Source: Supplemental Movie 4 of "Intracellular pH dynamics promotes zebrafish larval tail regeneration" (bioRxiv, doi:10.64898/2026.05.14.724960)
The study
The authors amputate the tails of zebrafish larvae at 3 days post-fertilization, measure and perturb intracellular pH, and test whether and how it matters for regeneration. One perturbation is EIPA, a drug that inhibits Na+/H+ exchangers.

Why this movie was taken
It is the drug-treated example in a set of neutrophil tracking movies; the set also has an amputated tail in vehicle (1% DMSO) and unamputated tails in each condition. Here, a live, anaesthetised Tg(mpx:dendra2); Tg(cdh1:cdh1-tdTomato) larva with an amputated tail is kept in 200 µM EIPA. Orange (mpx:dendra2) marks neutrophils; grey (cdh1-tdTomato) marks cell membranes. Single panel. Frames are registered maximum-intensity projections of spinning-disk confocal stacks (2-3 µm sections), one every 2 min, covering about 4 h after amputation; the printed clock (hh:mm) runs from 00:00 to 03:58. Imaging was at room temperature (21-23°C). Scale bar 50 µm. The treatment and the body axes are not labelled in the frames.

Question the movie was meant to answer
How do neutrophils behave in the tail during the first 4 h after amputation when Na+/H+ exchange is inhibited?

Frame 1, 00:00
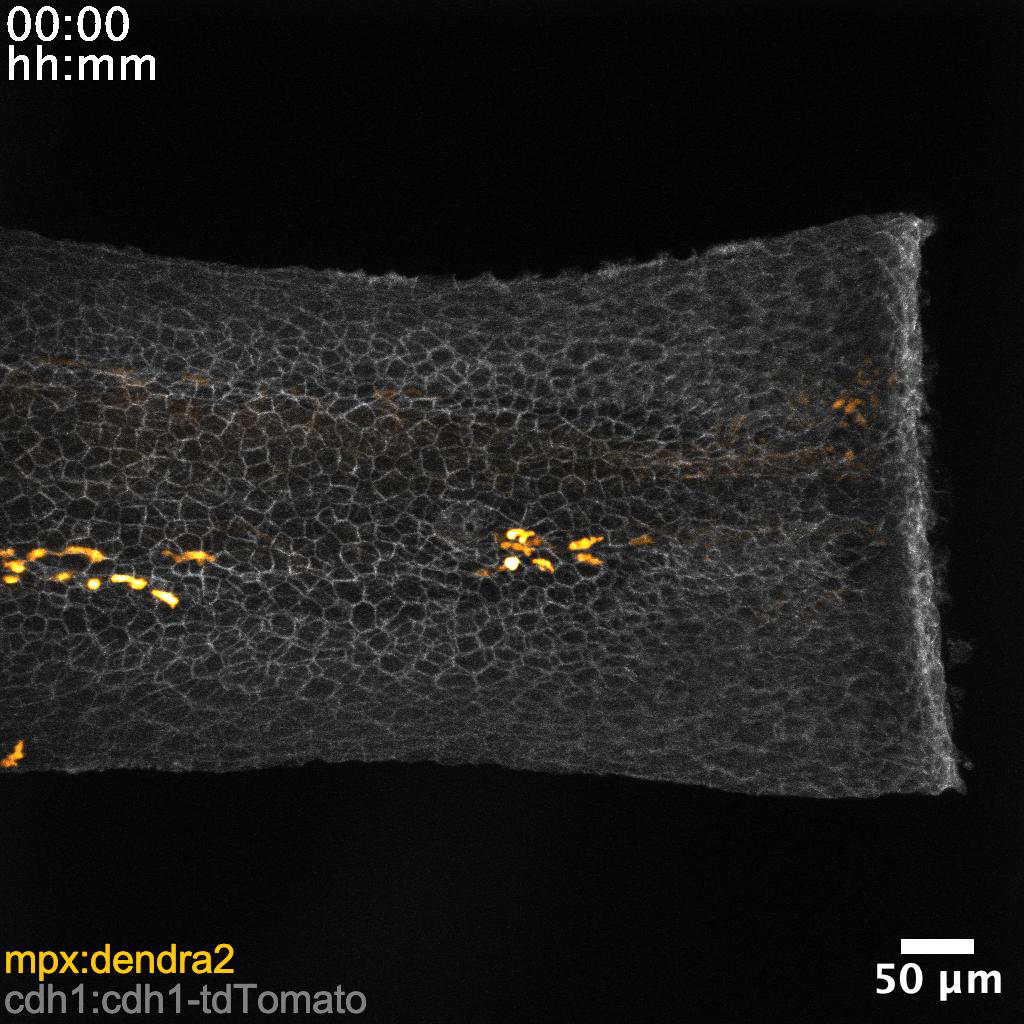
This is the stump of a zebrafish larval tail soon after amputation, with the cut surface facing distally. A thin epidermis covers it, and Cdh1-tdTomato (E-cadherin) outlines its polygonal cells, which are tightly joined along the trunk. Beneath lie the notochord, neural tube, muscle and vessels, largely unlabelled here. Neutrophils carry mpx:dendra2. At this age many normally reside in the caudal hematopoietic tissue, on the ventral side.

In other fin-wound studies, damaged epithelium releases cues such as hydrogen peroxide and chemokines, and neutrophils polarize and crawl toward them within minutes to hours. Na+/H+ exchangers export protons, and in migrating cells NHE1 helps organize actin at the leading edge. EIPA could therefore alter neutrophil motility directly, or alter wound signalling from the epithelium; this movie alone cannot separate these.

At the start, recruitment has barely begun, if at all. The bright neutrophils sit in a proximal row, probably hematopoietic tissue, and in a cluster roughly 200-275 µm from the cut. Some are round and others elongated, but a still frame cannot show who is moving. Dim signal near the stump could be deep neutrophils or autofluorescence. Cdh1 is dense along the cut, suggesting bunched or folded epidermis, though projection through the edge may contribute.

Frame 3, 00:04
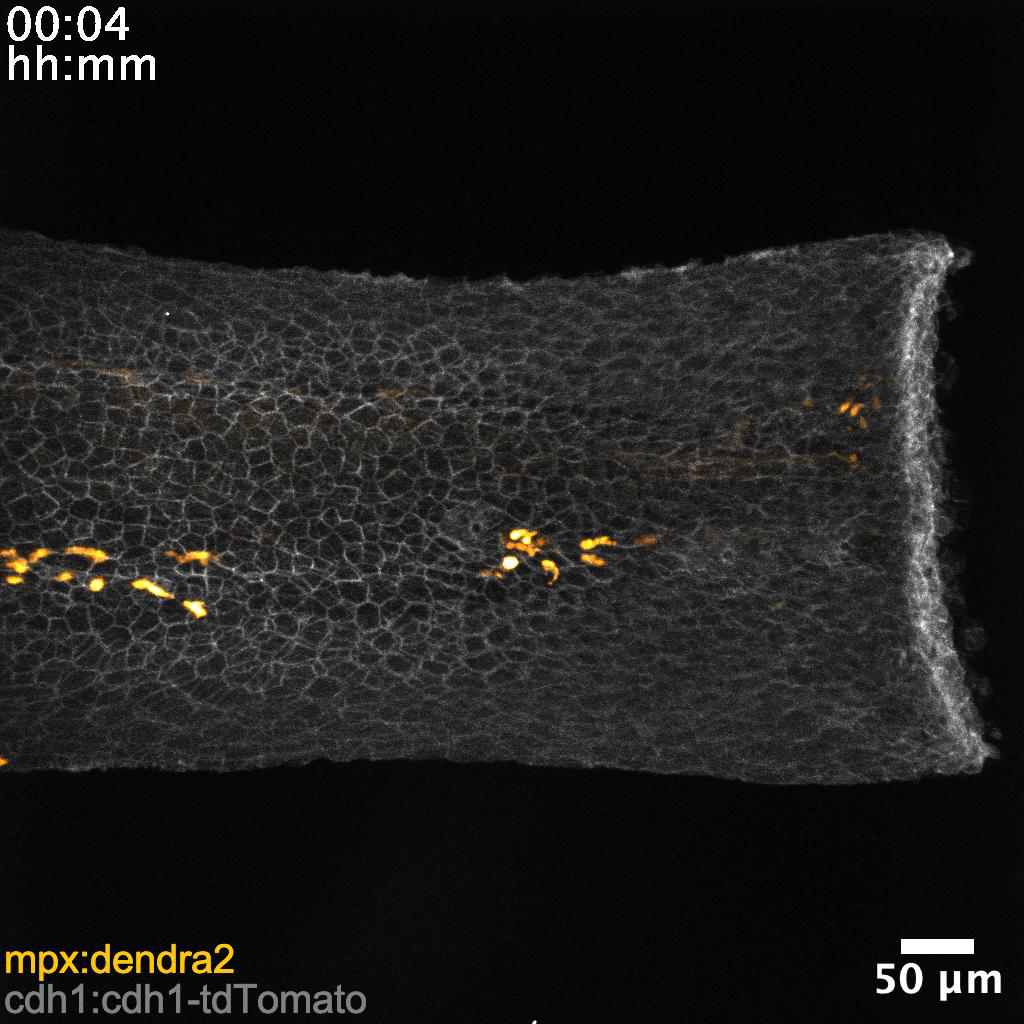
Neutrophil motility is already under way in EIPA, but it is patchy. In the proximal row, the leading cell on the ventral side crawls about 20-25 µm toward the stump in 4 min (roughly 6 µm/min) and the elongated cell behind it follows, while the round neighbour behind them stays put. In the distal cluster, one cell bends and stretches ventrally and another advances several micrometres, but the round cell barely moves. A neutrophil in the ventral fin instead slips proximally out of view. So Na+/H+ exchange inhibition has not abolished crawling here, though wound guidance cannot be judged from so few steps. The dim signal near the stump hardly shifts, which fits autofluorescence or immobile cells.

The epidermis reacts faster as a sheet: the cut face shortens by about a tenth as its corners draw inward and distally, and the Cdh1-dense rim broadens. This probably reflects contraction at the margin plus cells moving toward it, as in other fin wounds, although tissue curling could contribute.

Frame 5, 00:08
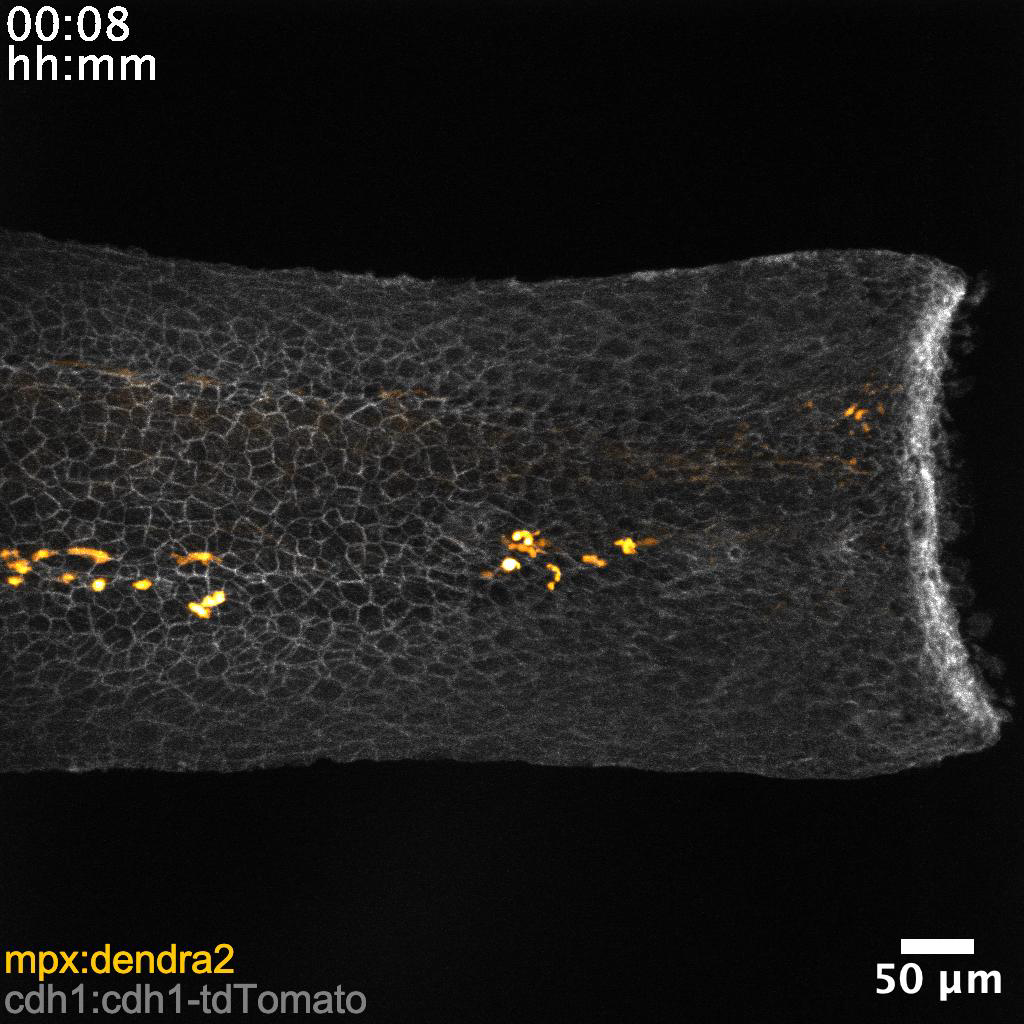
Neutrophils in EIPA keep crawling, but only a few advance. The leading bright cell of the distal cluster stretches toward the stump and then compacts about 20 µm farther on (about 5 µm/min), a cycle that fits protrusion followed by rear retraction. It is still about 200 µm from the wound. Its closest neighbour and the round cell hold position, and the curved cell mainly bends. Patchy movement suggests cells differ in activation or attachment, but this interval cannot attribute that to the drug.

In the proximal row, the leader becomes two adjoining bodies while the elongated follower is replaced by a small round cell. That earlier "follower" may have been two overlapping cells, one of which joined the leader.

The epidermis shortens the cut face by roughly another tenth. Both fin corners draw inward while the middle barely advances, leaving the margin more concave and its Cdh1 denser. This strengthens the case for contraction and crowding, probably actomyosin-driven, despite EIPA.

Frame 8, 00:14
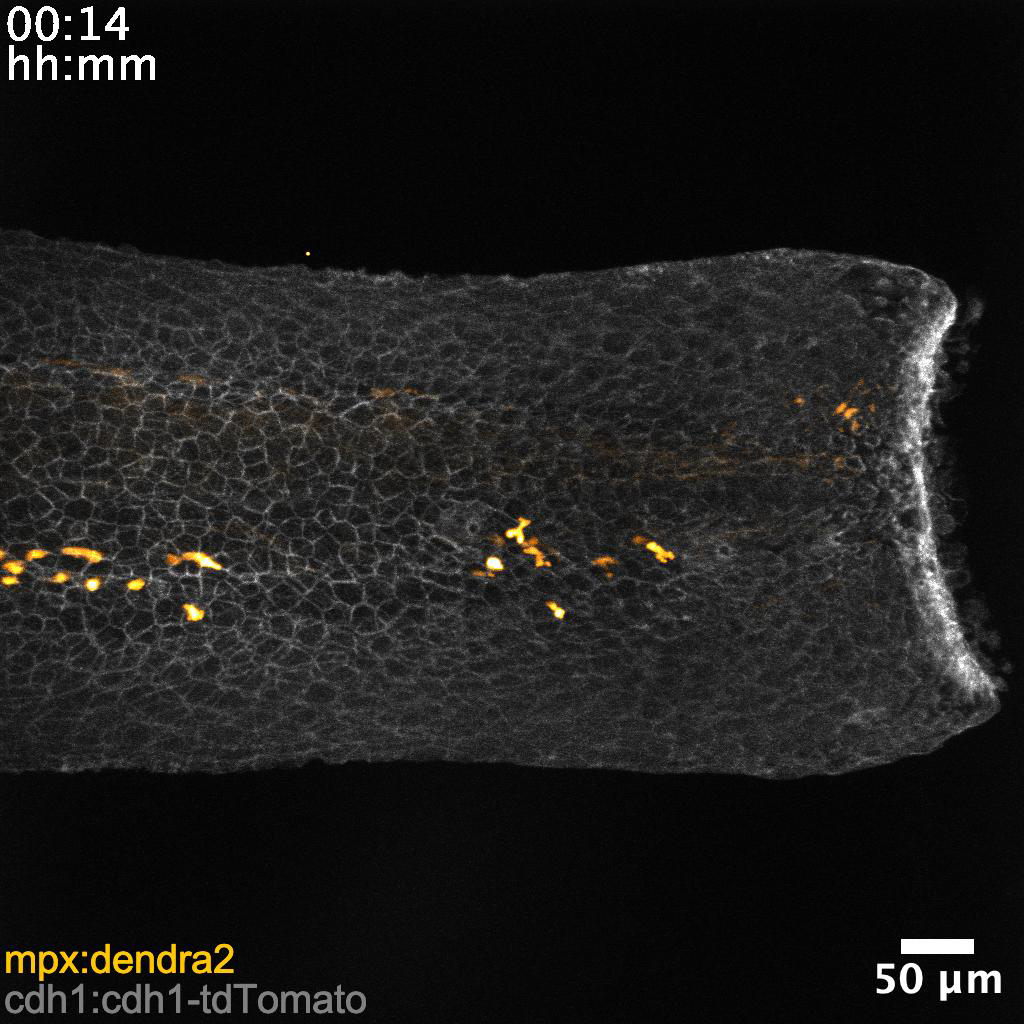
Neutrophils in EIPA are clearly crawling by now, but not as a group toward the wound. The leading cell of the distal cluster stretches and advances about 20 µm, and slightly more relative to surrounding tissue, which shifts several micrometres proximally. It is still roughly 180 µm from the margin. The curved cell straightens and moves a similar distance ventrally, across the wound axis. In the proximal row, the adjoining leaders separate, confirming two cells: one stays while the other crawls dorsally to meet the elongated cell. These cells can evidently move and turn, so weak or uneven wound guidance, local exploration or tissue barriers could explain the mixed directions. The round cell merely drifts with the tissue, as does the dim signal near the stump, further supporting autofluorescence or immobile cells.

The epidermis keeps drawing both fin corners inward. Small, rounded Cdh1 outlines now crowd behind the mid-margin, probably compressed or swollen cells, and rounded bodies protrude beyond it, perhaps damaged cells being shed.

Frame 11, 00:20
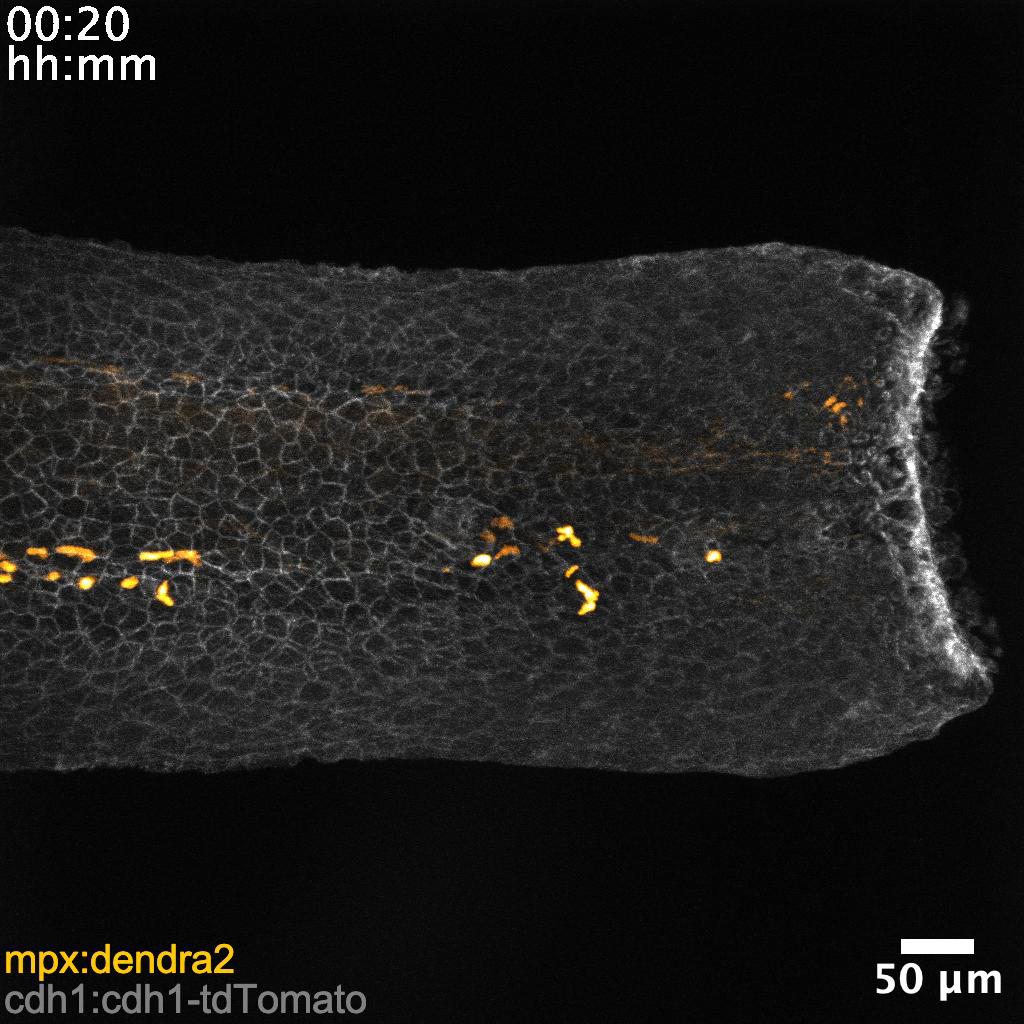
Several distal-cluster neutrophils in EIPA now make sustained progress toward the wound, so more cells are contributing than before. The leader covers about 36 µm in 6 min, fastest in the first 2 min, then compacts about 140 µm from the margin; the dimmer cell touching its rear stays behind. A branched neutrophil in the cluster advances a similar distance (about 6 µm/min), reshaping as it goes. Two others converge ventrally until their signals join, which may be contact or just overlap. The round cell still only drifts with the tissue.

Recruitment remains uneven: the ventral cell of the proximal row backtracks roughly 20 µm and moves dorsally, more than its neighbours' drift. Wound cues may be weaker there, or this cell may be exploring locally.

Behind the mid-margin, the rounded Cdh1 outlines enlarge around dark spaces while the cut face shortens little. Osmotic swelling or fluid-filled gaps between loosened cells could explain this. EIPA need not be the cause, because the vehicle-treated stump in this set opens similar or larger spaces along its margin by this time.

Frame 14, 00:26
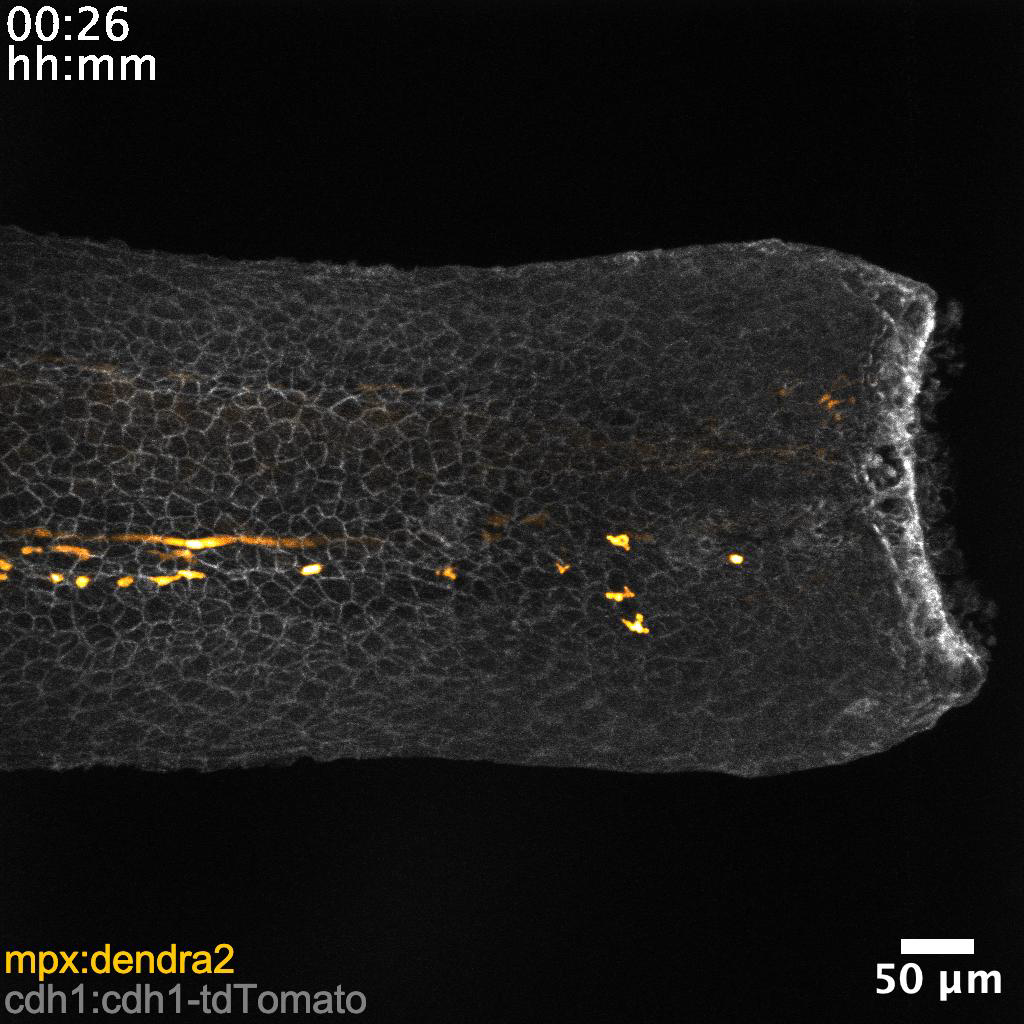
Neutrophils in EIPA are now advancing on a broader front, and some may be travelling by vessel. The branched cell crawls about 35 µm toward the wound (roughly 6 µm/min). The two cells that had merged ventrally separate into distinct branched bodies farther distally, so they had touched or overlapped, not fused. The leader gains only about 15 µm, mostly in one 2-min step, and remains about 120 µm from the margin. A small, dim neighbour makes no progress.

The long-immobile round cell elongates, then vanishes by 00:26, as a similar bright oval appears about 110 µm proximally. If this is the same cell, it moved too fast to crawl and was probably carried by venous flow. A roughly 200 µm mpx streak alongside the proximal row is also too long for one crawling cell, and probably records a circulating neutrophil smeared during stack acquisition.

The epidermis barely shortens the cut face, but dark spaces behind the mid-margin enlarge and a crease forms alongside, consistent with fluid accumulation and buckling.

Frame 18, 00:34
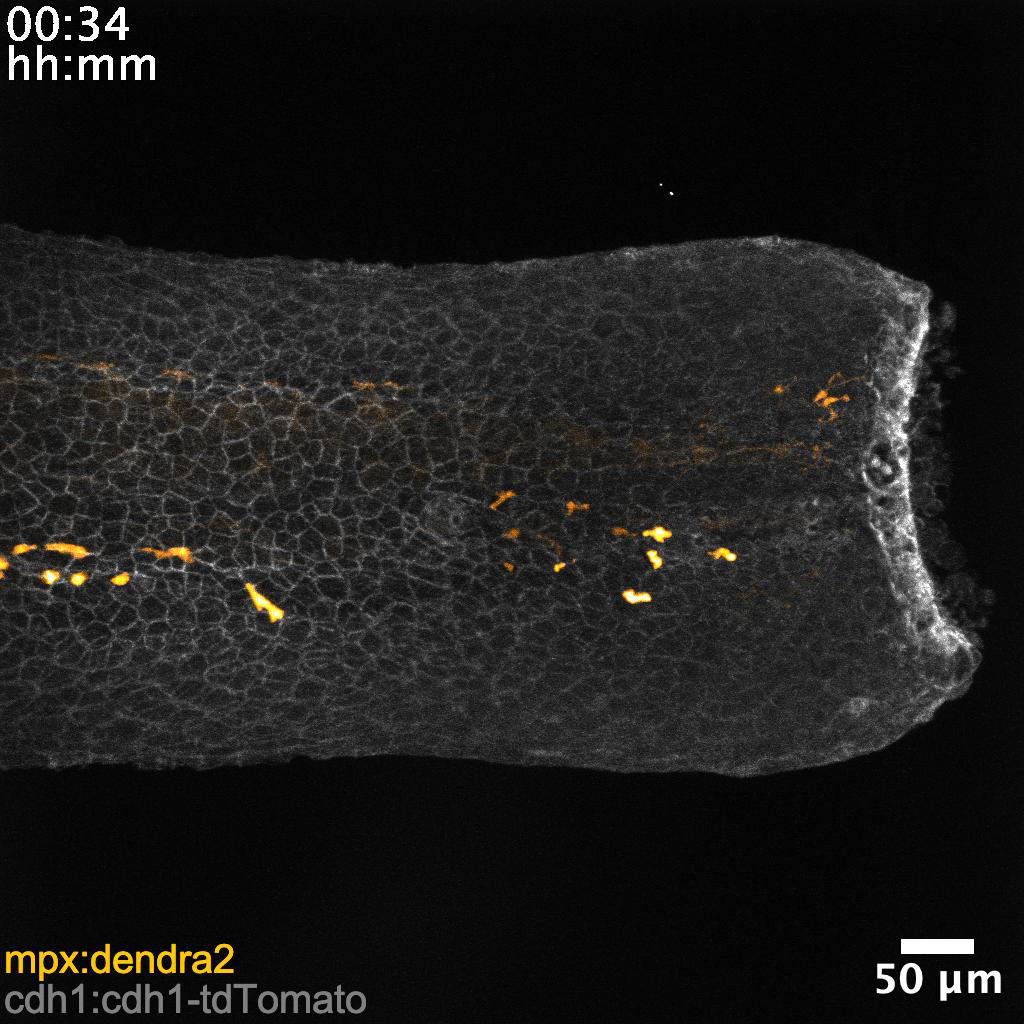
Neutrophils in EIPA keep mobilizing from proximal tissue, while the front of the response stalls. The most distal cell stretches but gains no ground, remaining about 120 µm from the margin. Behind it, the dorsal bright cell advances about 27 µm; its neighbour moves distally, then turns dorsally to join it, while the ventral cell goes forward and doubles back. Motility is therefore intact, but direction is inconsistent, which fits weak guidance here or local cell-cell cues.

The strongest mover leaves the proximal row, crawling nearly 60 µm distally and ventrally (about 7 µm/min) and elongating as it goes. Several dimmer cells between the groups also change shape and advance, two by about 30-40 µm; they are probably deeper neutrophils.

The oval cell and long streak vanish within 2 min, supporting transport in circulation. Another bright cell shifts proximally about 35 µm, then disappears, perhaps similarly.

The epidermis contracts little further, and its dark spaces behind the margin no longer clearly expand, so early swelling may be levelling off.

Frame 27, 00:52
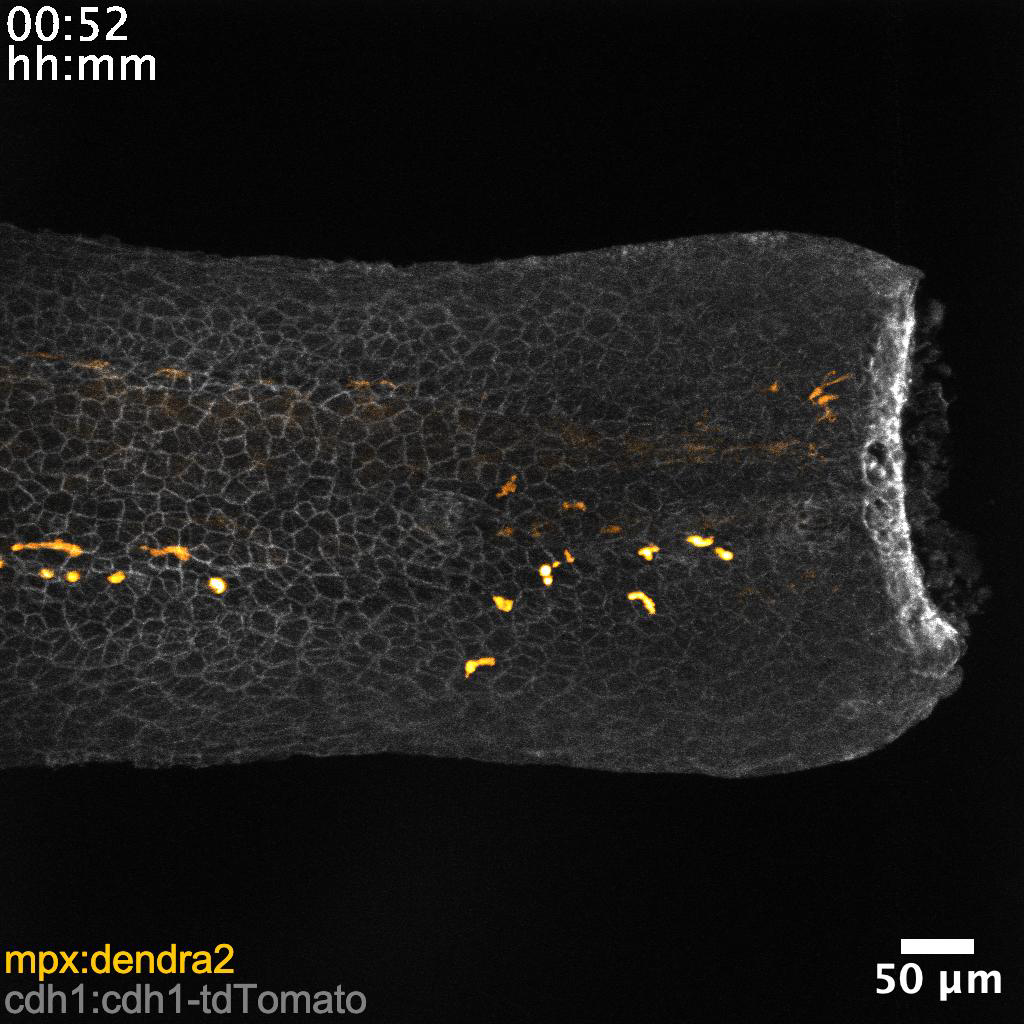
Neutrophils in EIPA show their longest sustained runs so far, led by recruits from the proximal tissue. By 00:40 the strong mover resolves into two cells. The proximal row has lost no visible member, so my earlier single cell was probably two travelling together. Both crawl distally, each covering roughly 110-120 µm by 00:52 (about 9-10 µm/min). This consistent direction fits guidance toward the wound, and it shows that inhibition at this dose does not prevent fast, persistent crawling.

Nearer the stump, the most distal neutrophil still holds about 120 µm from the cut. The dorsal cell joins it late, advancing about 30 µm, while others mainly reshape.

Another bright neutrophil appears abruptly, slips proximally about 60 µm and rounds up, then vanishes as a similar round cell appears about 110 µm farther proximally. Slow, then rapid transport in a vein could explain this.

The epidermis draws its ventral corner proximally, and the dark spaces shrink somewhat, suggesting that swelling is subsiding or the rim is compacting.

